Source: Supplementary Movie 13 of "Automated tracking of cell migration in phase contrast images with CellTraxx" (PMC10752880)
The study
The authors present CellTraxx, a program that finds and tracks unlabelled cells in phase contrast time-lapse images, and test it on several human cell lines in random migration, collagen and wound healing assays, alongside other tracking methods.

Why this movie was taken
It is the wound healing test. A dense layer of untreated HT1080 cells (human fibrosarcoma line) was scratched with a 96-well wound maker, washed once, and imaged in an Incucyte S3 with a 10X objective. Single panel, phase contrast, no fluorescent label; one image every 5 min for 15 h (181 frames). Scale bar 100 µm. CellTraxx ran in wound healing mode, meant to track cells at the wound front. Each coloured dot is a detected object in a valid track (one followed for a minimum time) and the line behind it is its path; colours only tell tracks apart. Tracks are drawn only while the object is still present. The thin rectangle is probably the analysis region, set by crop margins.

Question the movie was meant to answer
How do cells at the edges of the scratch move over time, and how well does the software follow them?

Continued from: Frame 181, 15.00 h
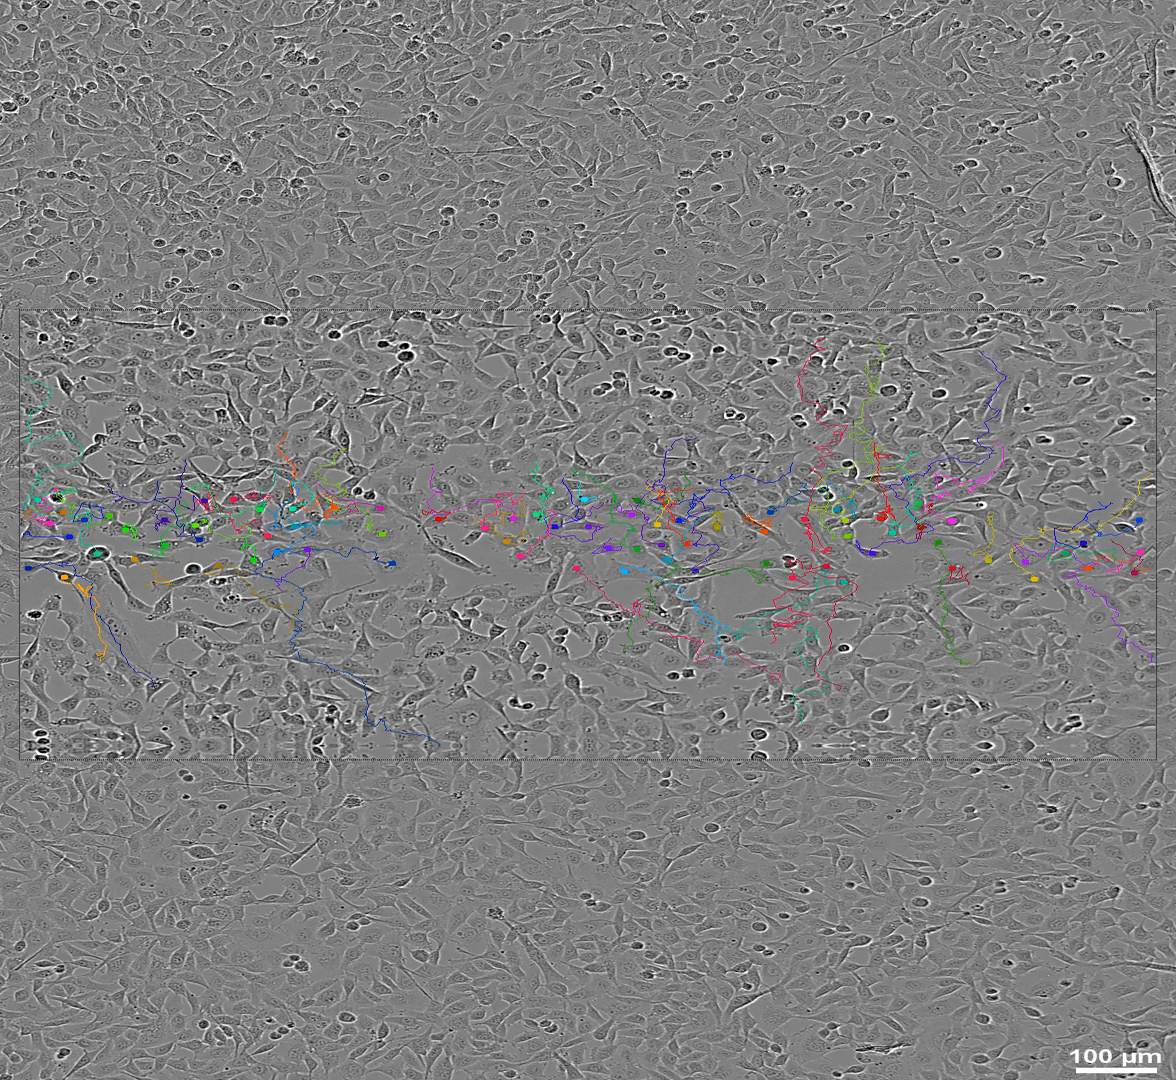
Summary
HT1080 cells close this wound by loosely coordinated migration of individuals. The neighbour-free side probably favours Rac-driven protrusion, adhesion and myosin-powered rear release, while weak cohesion lets cells separate. At 0 h, two crumpled borders faced a gap of about 670 µm, allowing for frames squeezed to two-thirds across the wound. They respread within 0.7 h and advanced near 35 µm/h per side over the first 2 h. Closure then slowed gradually, to about 20 µm/h per side by 6–8 h, when the gap was 210–265 µm, and to under 20 after that. The fronts broke into lobes, clusters and scouts; leaders stalled, turned or were replaced by followers, and holes opened behind them. Two leaders appeared to make first contact at 10.33 h, a second bridge formed by about 11 h, both ends joined by 12.75 h, and by 15 h the sheets formed an open network whose largest pockets were 80–100 µm across. Round cells that became doublets and then flattened show that division continued, but visible migration accounts for most of the early advance.

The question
Partly answered. Cell movement is clear: border cells go gapward on average, but along bent, intermittent paths with long sideways stretches, and net closure is much slower than the fastest individuals (1.92–4.33 h, 7.92 h, 10.33 h). Meeting by local bridges shows at 10.33–15 h.

Software performance can only be judged by eye. Tracks follow many front cells plausibly as the fronts shift, and some span hours; the fan-shaped cell keeps one track throughout. However, static gap specks are tracked, one until about 12 h, one track jumps from a static speck to a drifting one at 2.25 h, and some tracks end while cells remain (14–15 h). Crowding makes identity swaps hard to exclude. Accuracy would need comparison with manual tracks.

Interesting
1. Closure slows before the first visible contact, and loss of direction contributes as well as loss of speed. For tracked cells, the share of hourly displacement that points gapward falls from about 0.8 to 0.5–0.6 by 5–6 h, while the displacement itself falls less, from 35–45 to about 25–30 µm. Dispersal with too little crowding to keep motion gapward could explain this. The slowing is fairly certain, the cause is not; medium or serum changes are alternatives. Vary seeding density and refresh medium, measuring speed, persistence and direction separately.

2. The upper sheet, which looks denser, advances farther by 11.25 h (about 330 against 245 µm), while the lower front opens more holes. Local density may sustain directed advance. Confidence in the cause is low with one wound and two edges. Pair sheets of set densities across many wells, with nuclear labels.

3. Opposing leaders meet without clear recoil, and bridges gain cells, so contact inhibition of locomotion may be weak between these cells; yet one bridging spindle lets go of its partner within an hour. Confidence is moderate for the absence of obvious recoil, low for mechanism. Film isolated collisions at higher magnification with actin and N-cadherin reporters, measure velocity changes, then perturb N-cadherin or Eph receptors.

